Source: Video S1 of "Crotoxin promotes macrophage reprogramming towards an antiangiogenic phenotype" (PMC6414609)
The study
The authors treat rat peritoneal macrophages with crotoxin (CTX), a rattlesnake venom toxin, or leave them untreated, collect the culture supernatant, and test what it does to cultured mouse thymic endothelial cells (t.End.1).

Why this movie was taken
It is the control of a pair; the other movie uses supernatant from CTX-treated macrophages. Here the endothelial cells are in supernatant from untreated macrophages. The text calls it a wound-healing time-lapse: a cell layer on type I collagen is interrupted to leave a cell-free strip. (The video legend instead describes sparse plating, 1,000 cells per well, which does not fit the dense layer in the frames.) Single panel, grey-scale transmitted light, no fluorescent marker described; InCell Analyzer 2200, 10x objective. The legend says 24 h of recording; the interval between these 55 frames is not given, and no clock or scale bar is visible in the first and last frames.

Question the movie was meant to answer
How do endothelial cells at the edges and the width of the cell-free strip behave over time in control supernatant?

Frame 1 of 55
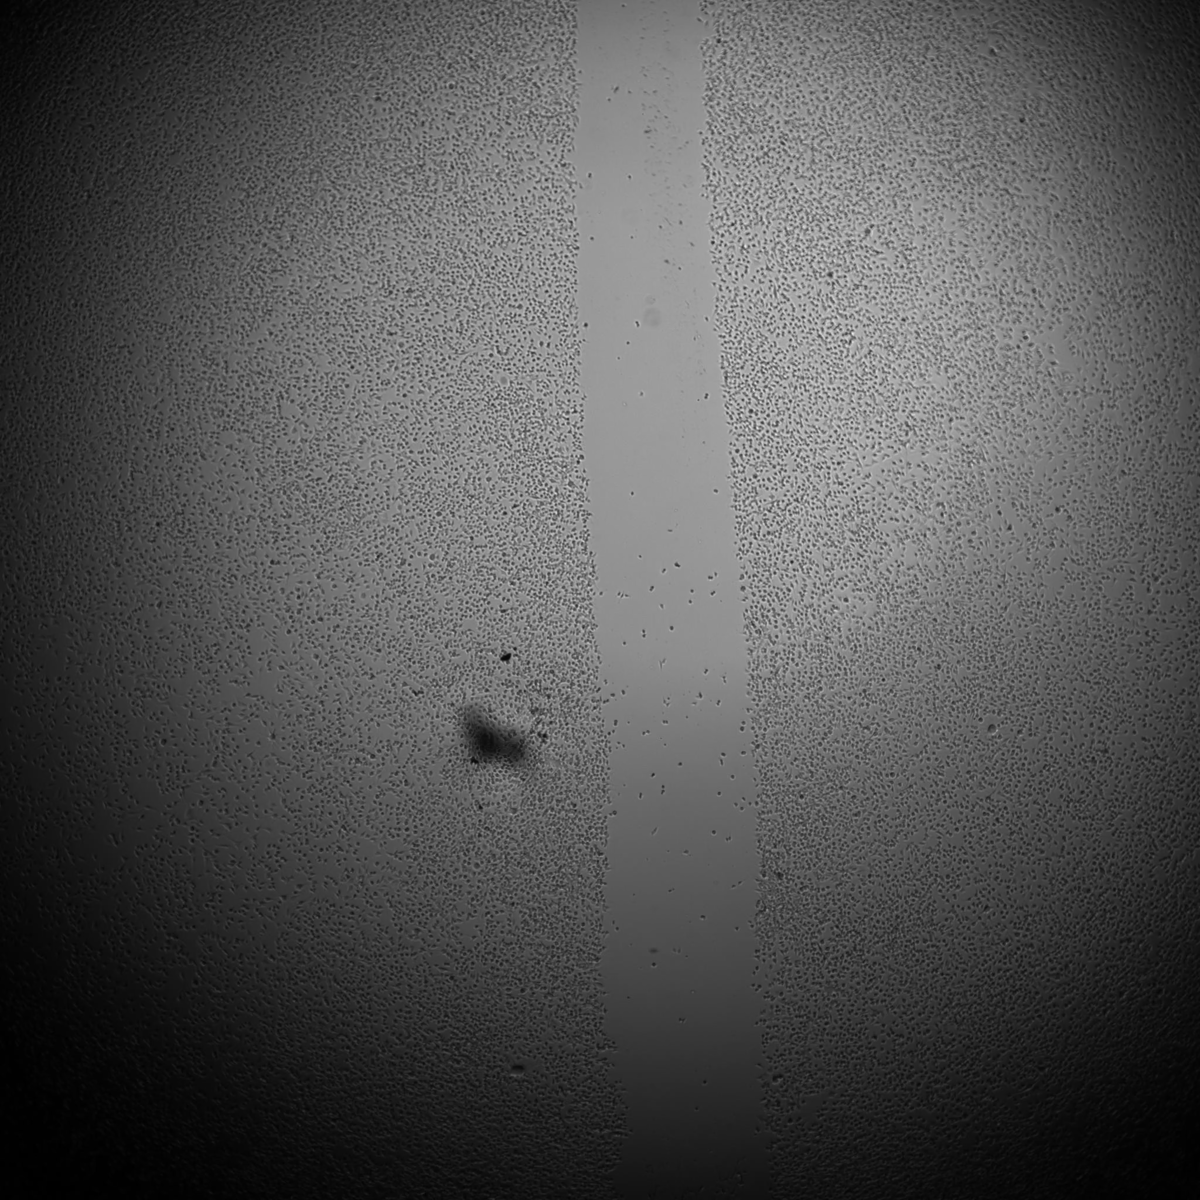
Mouse thymic endothelial cells sit here as two dense populations on type I collagen, facing each other across a strip that is almost free of cells. Endothelial cells generally respond to such a gap by polarising toward the free space: Rac-driven actin assembly pushes out lamellipodia, collagen-binding integrins grip the matrix, myosin pulls the rear forward, and cadherin junctions can couple leaders to followers. Resting macrophages secrete cytokines, growth factors and proteases that could tune this, so the control asks how far the cells close the gap in that secreted mix, without crotoxin treatment of the macrophages. Division could also add cells over 24 h, so closure alone would not prove migration.

At this point invasion has hardly begun, if at all. Both margins are still nearly straight, with no broad protrusions or cell streams resolved at this magnification. Most cells are compact and rounded, with bare substrate between many of them, so this is a crowded population more than a sealed monolayer; probably many have not fully spread, though some farther from the gap are elongated. The few single cells and pairs within the strip are probably left over from making the gap or resettled there, since a single frame cannot show that they migrated in.

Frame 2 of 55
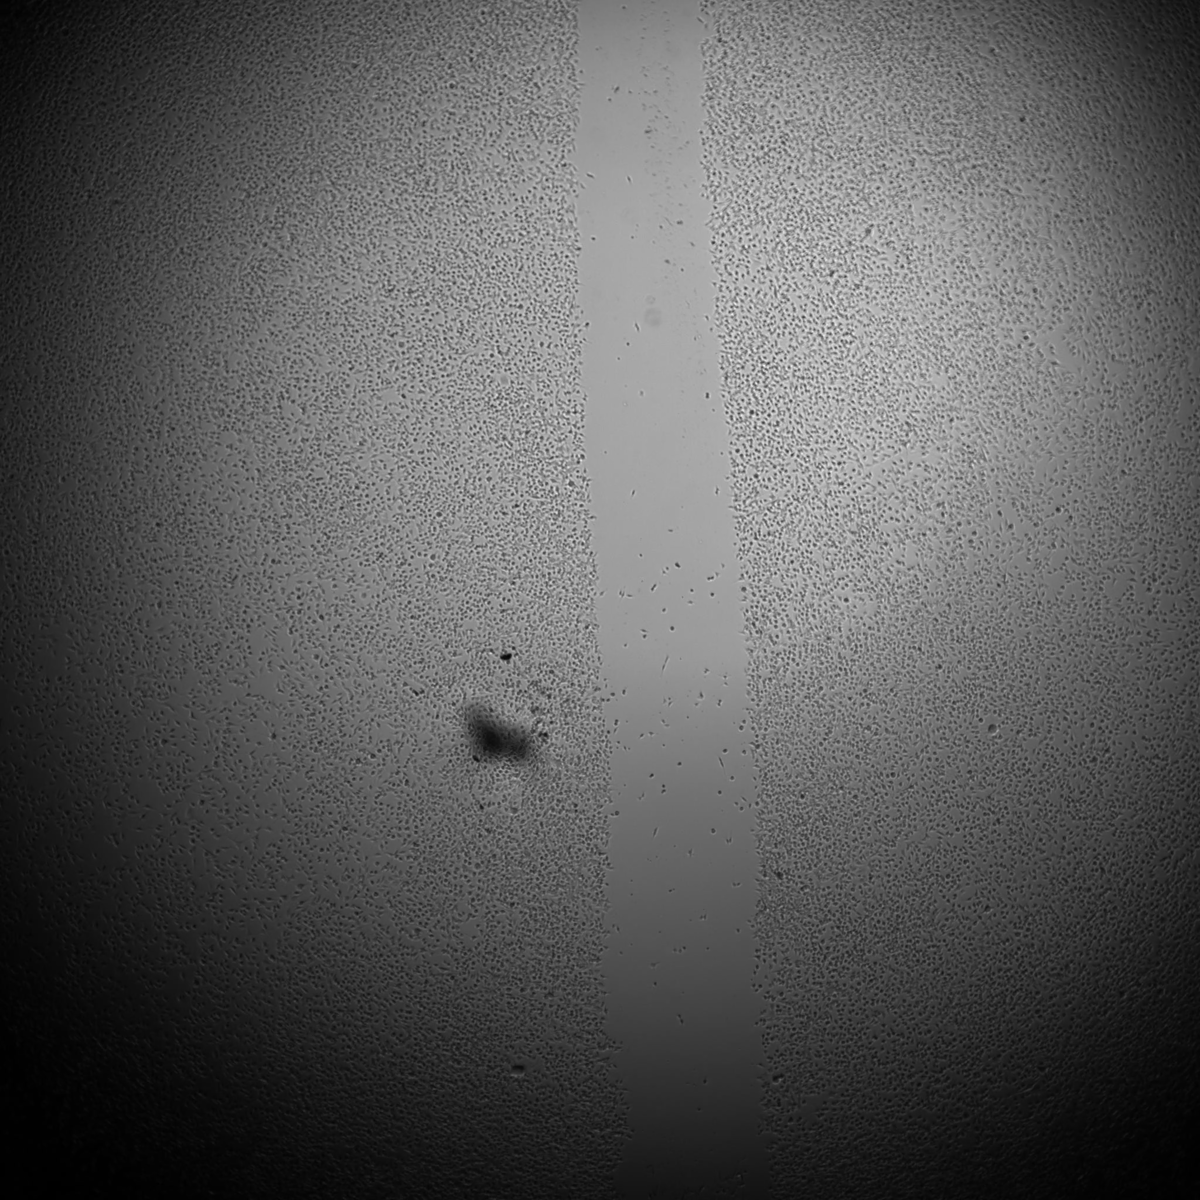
The endothelial cells are spreading and starting to polarise, before the layer as a whole has begun to advance. This is clearest in the isolated cells within the strip: several that were compact are now spindle-shaped with thin processes, while others nearby stay round. Many cells in the looser parts of both populations have also lengthened, which supports the earlier guess that they were not fully spread. Probably integrins are engaging the collagen and actin is pushing out protrusions. If the 24 h are evenly divided, the interval is about 27 min, enough for such a shape change.

Along both margins, some cells now extend short, pointed processes into the free space, so the edges look slightly rougher. The strip is scarcely narrower, and the strip cells have mostly stayed near their former positions. Their long axes point in varied directions, several along the strip, so this looks more like attachment and exploration than directed closure. Whether the macrophage supernatant contributes cannot be judged here.

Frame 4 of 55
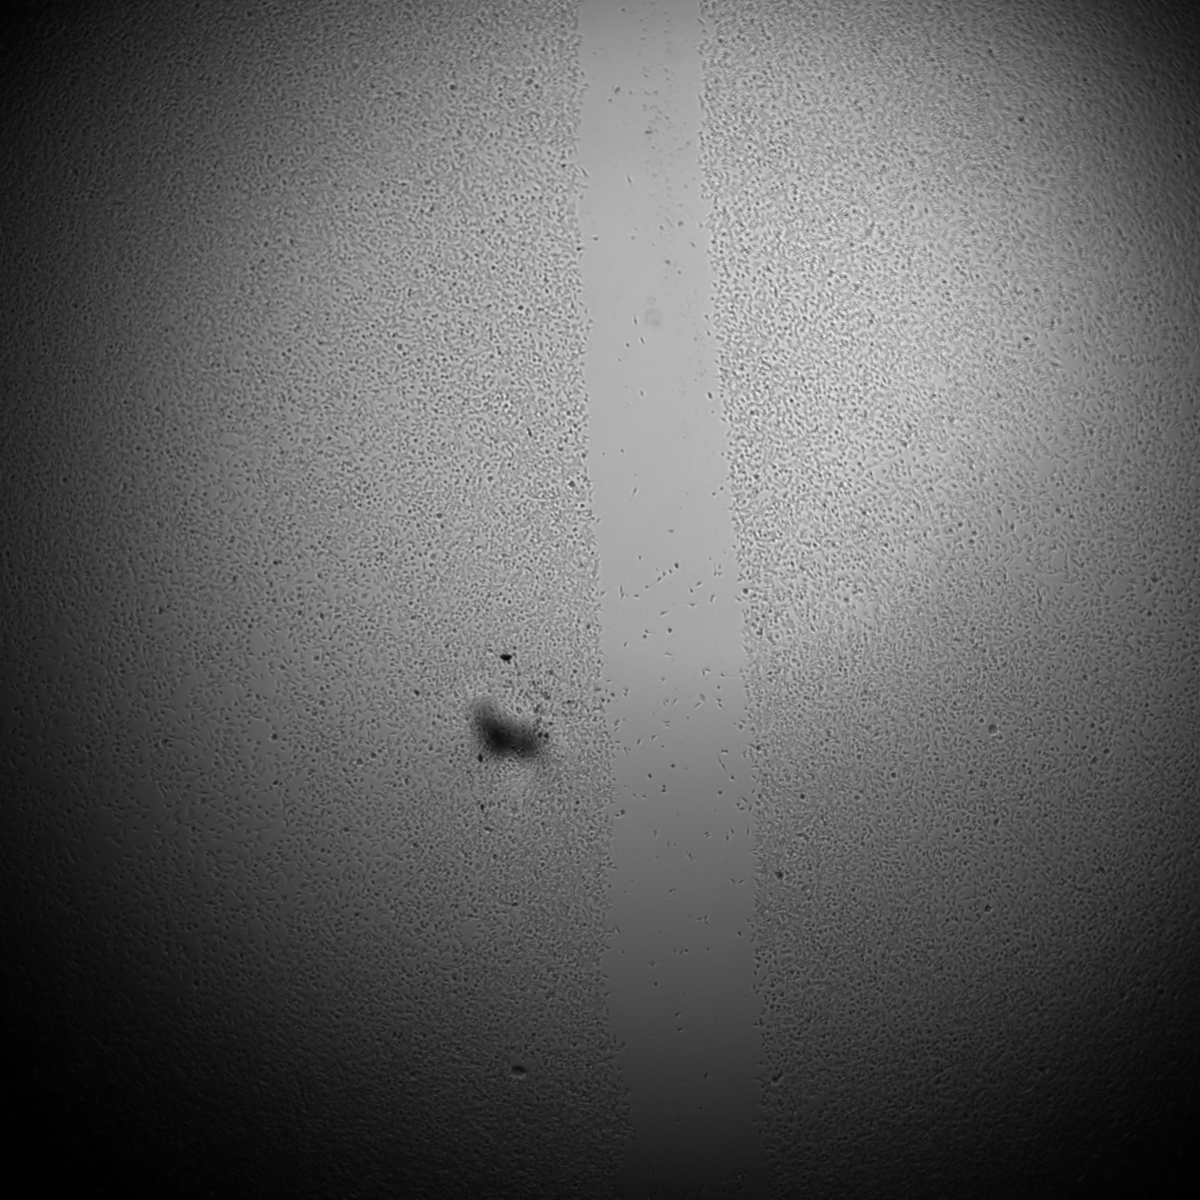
The endothelial cells are now flattening across both populations, so each covers more collagen and the layer is closing up from within. Over these two intervals (about 53 min if the 24 h are evenly divided), most compact, dark cells become paler and elongated, and many bare patches between them fill. A spread cell is thinner and refracts less light. A small focus shift could add to the fading, but cells that stayed round, in the layer and in the strip, are still dark, so much of the change is probably real spreading.

At the margins, more cells have lengthened and several point into the free space, making the edges finely serrated. The strip has narrowed only slightly, by about a cell's reach, which spreading of edge cells could explain without net migration. Pressure from spreading neighbours may also push them outward. The strip cells keep changing shape and orientation but travel little, so they are not bridging the gap.

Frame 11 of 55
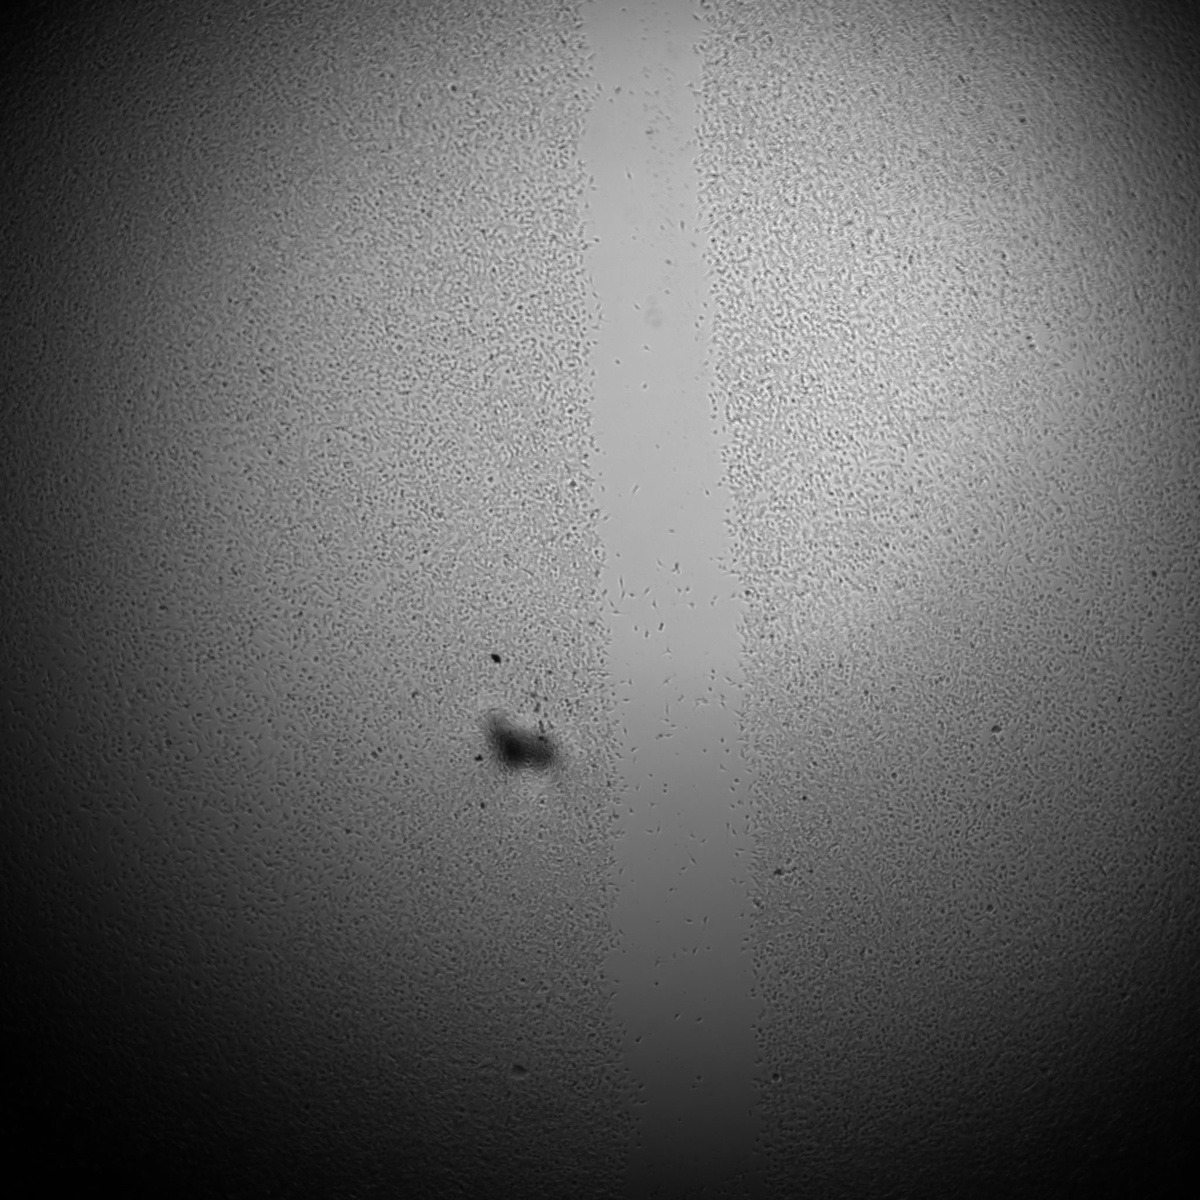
The endothelial cells at the margins have begun slow, loosely coordinated migration into the strip. Over about 3 h, if the 24 h are evenly divided, the front in the close-up advances by roughly a cell length and the whole strip narrows by about a tenth or less, gradually rather than in a burst. More edge cells lie across the margin with processes over free collagen, and several spindle cells sit just ahead of it, separated by bare substrate. This suggests weak coupling between neighbours more than a sheet pulled by leaders, though some of these cells may have been in the strip already.

The strip cells have changed position and direction as well as shape, so they are now motile, probably through repeated protrusion and retraction, but they show no common heading. A few stay round and in place, probably poorly attached or dying. Many compact, dark cells also remain behind the margins, so the infilling noted earlier is incomplete. Spreading and crowding may still contribute to the advance; division cannot be judged.

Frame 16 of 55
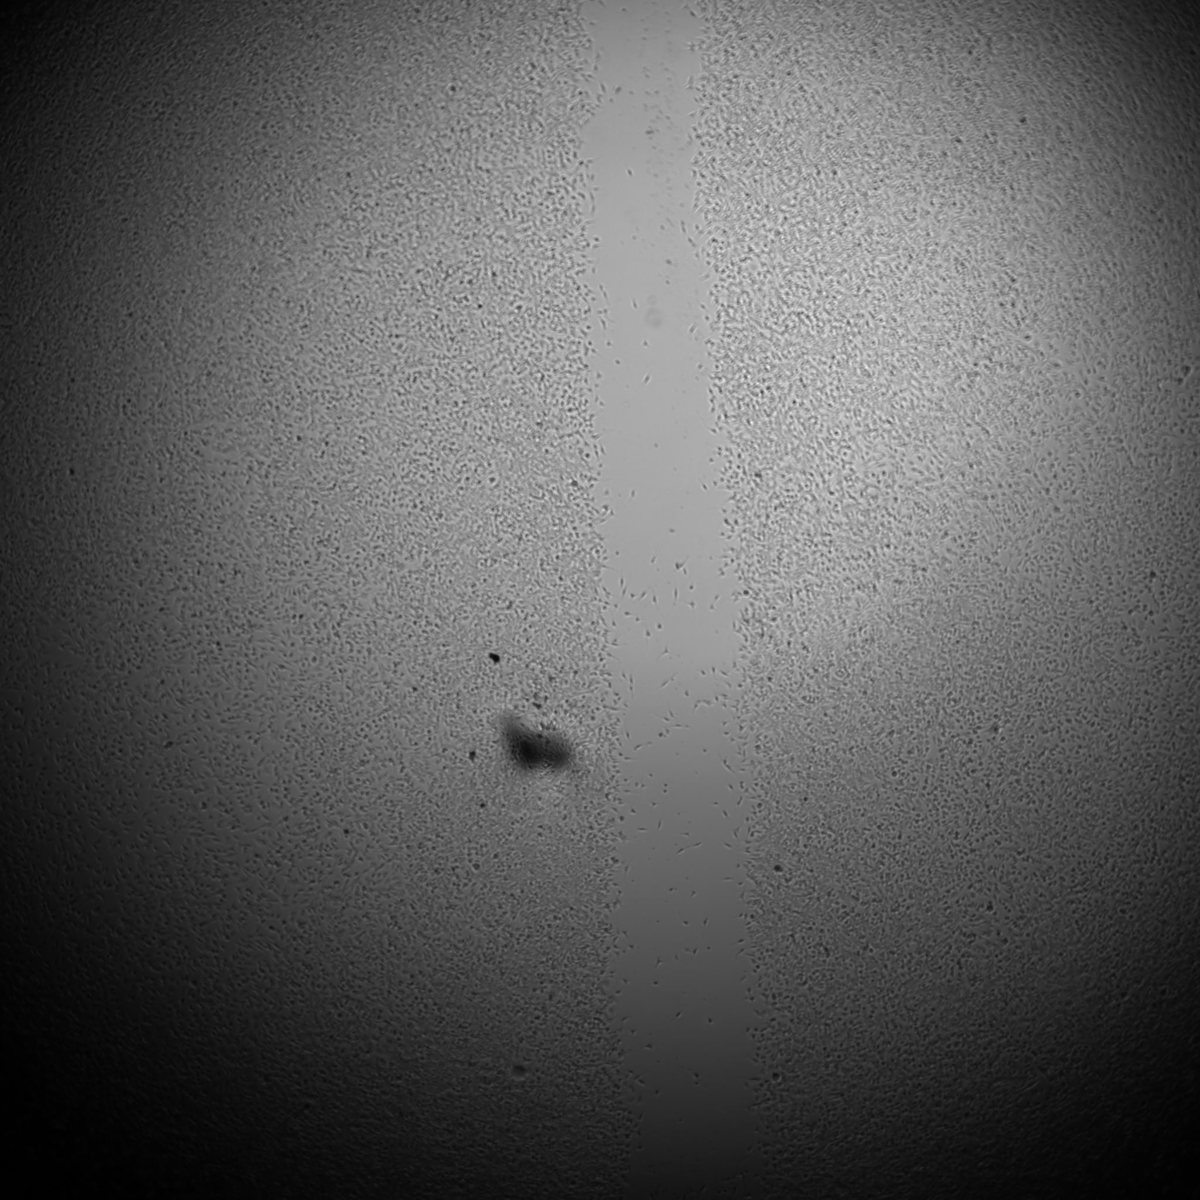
The endothelial cells continue the same slow, individual-style invasion, with no sign of acceleration. Over about 2.2 h, if the 24 h are evenly divided, the two fronts gain only a fraction of a cell length to about one cell length each, and the strip narrows by about 7%. The margin is more ragged: pointed cells lie side by side or just ahead of it with bare collagen between them, as expected if each cell pulls on its own adhesions and junctions transmit little force.

The strip cells still change shape and heading without bridging the gap. One multipolar cell has barely moved, probably because its competing protrusions cancel out, and a round pair stays put. A large out-of-focus clump on or above the layer has slid toward the strip, while smaller dark clumps beside it stayed or shifted the other way. It therefore does not show a coherent flow of the layer beneath; cells may be tugging it, or it may be drifting passively.

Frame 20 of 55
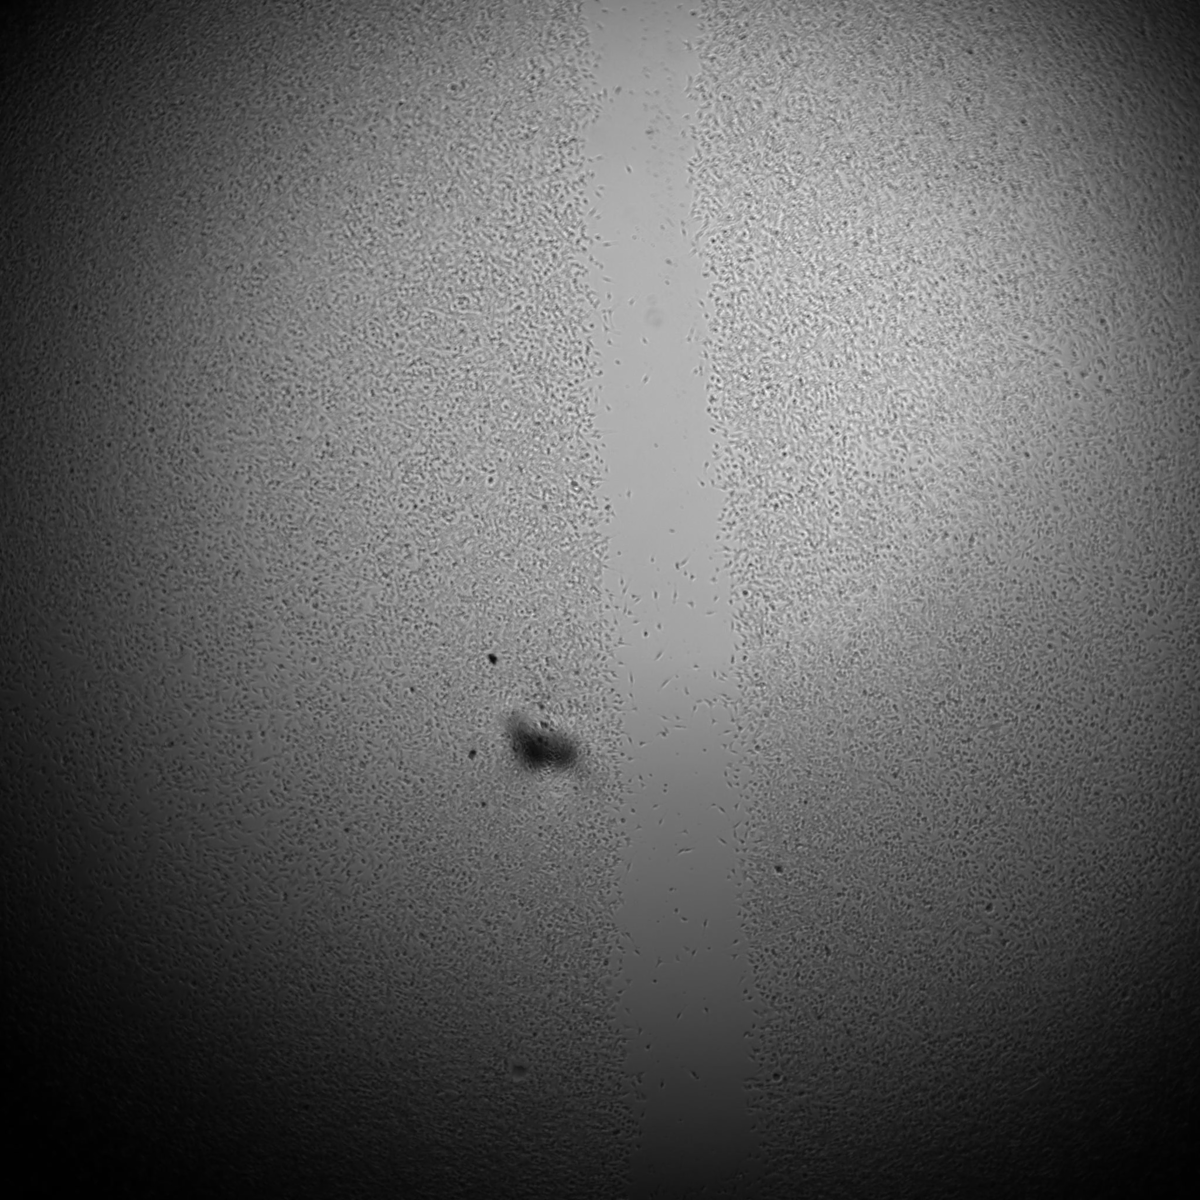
The endothelial cells keep advancing into the free collagen at the same slow pace. Over about 1.8 h, if the 24 h are evenly divided, each front gains at most a fraction of a cell length and the strip narrows by about 5 to 6%, with no burst. Pointed edge cells still reach out separately, and no cohesive fingers form, which fits weak mechanical coupling between neighbours.

The strip cells show why motility and closure can diverge. What is probably the earlier multipolar cell is now a spindle that has shifted slightly, as expected if one protrusion came to dominate. A nearby angular cell has become compact and dark. It may have lost adhesion or rounded up before mitosis, but no daughters are visible. A long spindle and the round pair have hardly moved.

The large clump has crept further toward the strip while its smaller neighbours stayed nearly in place, so it still does not indicate flow of the layer.

